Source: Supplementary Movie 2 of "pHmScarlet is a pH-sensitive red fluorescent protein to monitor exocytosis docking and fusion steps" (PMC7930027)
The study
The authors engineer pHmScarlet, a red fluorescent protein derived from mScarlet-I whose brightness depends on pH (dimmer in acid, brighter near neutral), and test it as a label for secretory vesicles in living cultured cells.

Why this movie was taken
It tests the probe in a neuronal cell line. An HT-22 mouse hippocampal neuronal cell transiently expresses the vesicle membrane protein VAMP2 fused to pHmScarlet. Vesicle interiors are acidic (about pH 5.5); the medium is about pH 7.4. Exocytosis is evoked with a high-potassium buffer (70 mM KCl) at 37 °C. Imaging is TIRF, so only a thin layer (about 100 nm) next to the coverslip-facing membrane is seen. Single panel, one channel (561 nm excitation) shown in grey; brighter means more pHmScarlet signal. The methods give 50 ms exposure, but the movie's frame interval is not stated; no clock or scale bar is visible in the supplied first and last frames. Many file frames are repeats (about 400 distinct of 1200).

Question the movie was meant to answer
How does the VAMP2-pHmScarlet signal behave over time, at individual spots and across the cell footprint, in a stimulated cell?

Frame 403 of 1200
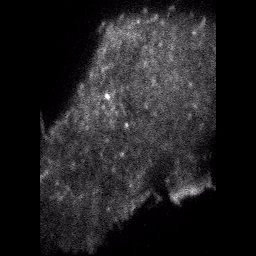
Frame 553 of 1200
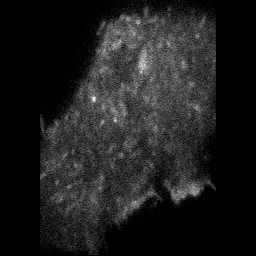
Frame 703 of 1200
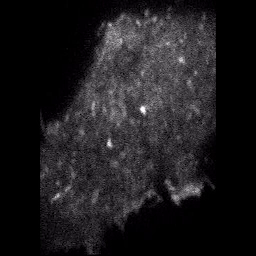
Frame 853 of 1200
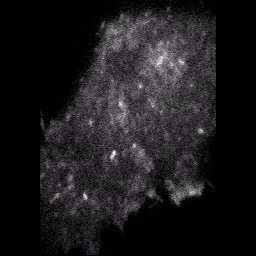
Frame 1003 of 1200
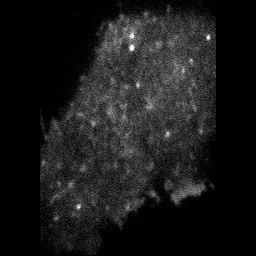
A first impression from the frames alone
Carriers stay bright and compact for tens of frames before they erupt and spill VAMP2. Seen: the movie notes record compact spots that hold for about 15-40 frames and then erupt into a haze, near frames 335, 551, 585, 844, 955, 990 and 1050. The sheets show the before and after at 548 to 553, and at 821 to 853. Established: full fusion should neutralise the lumen and release the membrane protein in quick succession. Inference: neutralisation and cargo release may be separate steps, through a narrow or restricted pore, or the carriers may already be near neutral (recycling endosomes) and wait while docked. The second option would mean that many flashes do not report de-acidification at all, which matters for a pH probe. The brightening at eruption could then come from flattening into the evanescent field.

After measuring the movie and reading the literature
Vesicles wait, brighten in place, then spill
In one movie of one nerve-like cell, most vesicles that spilled a membrane protein into the cell surface were seen beforehand as sharp dots (the docking wait the paper already reports), and in 5 of 21 spills the dot first brightened in place and stayed sharp for a moment, a stage the paper draws once but does not discuss.

What could decide the mechanism comes first: an acid pulse during the bright phase, a pH-insensitive co-label, a recycling-endosome marker and more cells. None is available in these files, so lumen pH and pore state are untested.

What is seen is clear. In this HT-22 cell, 20 of 21 strict eruptions had a compact spot within three pixels of the eruption centre just beforehand, against 5.1% for random places at the same times. Fourteen of 21 could be traced back at least 14 file frames; seven had 10 frames or fewer. So the wait is common but not universal.

Two kinds of spot appear. Some are dim and long-lived, and their total signal climbs about 5-14 fold at the burst (583, 843, 953, 1137). Flattening into the evanescent field should give only about two fold, so these look like acidic vesicles losing their acidity at fusion, against the idea that these flashes do not report de-acidification. One, at 259, rises only about three fold and is ambiguous. This is the docking stage that the paper names and times at 2-30 s in INS-1 cells. The reader's 15-40 frames are roughly 0.7-3.4 s on an uncertain scale.

In 5 of 21 eruptions (73, 105, 337, 711, 1051) the spot is bright and compact for three to eight kept frames, then spreads with a 1.3-2.4 fold gain. Neutralisation before release fits these, but so does a near-neutral carrier coming into view. Other events grow over two or three frames, or show one or two bright compact frames, and do not count as plateaus. The paper plots one plateau from this cell in Fig. 4h, but its text mentions only a rapid rise and decay.

In the INS-1 movie, spreading trailed brightening by at least three kept frames in 0 of 30 eruptions, against 5 of 21 in HT-22, after window-limited values (three and four) were set aside. At two kept frames the figures are 0 of 30 and 10 of 21. This is one cell of each type, the INS-1 interval was not calibrated, and compact spots clip, so no cell-type claim follows. The paper's primary-neuron event has a single peak.

The kind of event is known. VAMP2-pHluorin appearance and spread are already used as separate landmarks, beta-cell granules neutralise before losing peptide, and neuronal receptors can remain clustered after pore opening. What is left as new is the count in one cell.

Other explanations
A. Near-neutral recycling carrier that arrives, waits and spills. For: modest rise at spreading fits flattening; VAMP2 acts in recycling-vesicle fusion (PMC4571095). Against: most plateaus switch on in place within one kept frame, and the dim class rises too far. About 30% for bright plateaus, 10-15% for dim waits.
B. A docked vesicle moving closer to the glass. Fits the 2 fold pre-step at 951 or 841; fits poorly the roughly 10 fold onset at 105 and 337, unless it arrives from outside the field. About 15% for bright plateaus.
C. Chance overlap: excluded by position (20/21 against 5.1%), except 857.
D. Mid-exposure fusion, compression or clipping: can explain single-frame stages and part of the ratios, not plateaus of 3-8 kept frames. INS-1 also clips and shows no lag, but its frame interval was not calibrated.
E. Two vesicles fusing in succession: possible for 1051 and not excluded elsewhere.

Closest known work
Nearest in print: PMC5661106 (opened, passages): VAMP2-pHluorin in MIN6 cells; appearance marks pore opening, spread marks collapse, and long non-spreading events are read as kiss-and-run. Same probe logic; the passages read do not describe a plateau followed by spread.
PMC6557626 (opened, passages): in about 40% of granule events in human beta cells the lumen neutralises through a restricted pore before cargo is lost. Same two-step logic; soluble NPY cargo, other cells.
PMC4217495 (opened, passages): neuronal receptors stay clustered after pore opening, more often with KCl; plateau then fast decay with bafilomycin.
PMC5525284 (opened, passages): TfR-pHluorin fusion with a separate release rate.
PMC4571095 (opened, passages) and PMC8419334 (opened, passages): recycling carriers and persistent events.
PMC7930027 (source, opened): docking waits, and one plotted plateau.
Left as new: only the count of plateaus (5/21) in one HT-22 cell and their absence (0/30) in one INS-1 cell.

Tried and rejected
Offset from a recent-past subtraction gave 3-5 px, because the precursor was subtracted; replaced by a long-median baseline. A brightness-only null was weak: 6/21 above its 99th percentile. Conserved total intensity was tested and not found. The stated 400 distinct frames was not supported. The first montage position for the Fig. 4h event was wrong, corrected in checks. My first draft said that all three long INS-1 lags were bright neighbours; only the one at 597 was seen in a montage, so they are now called window-limited. It also said that about half of eruptions have a retained stage; strict plateaus are 5/21.

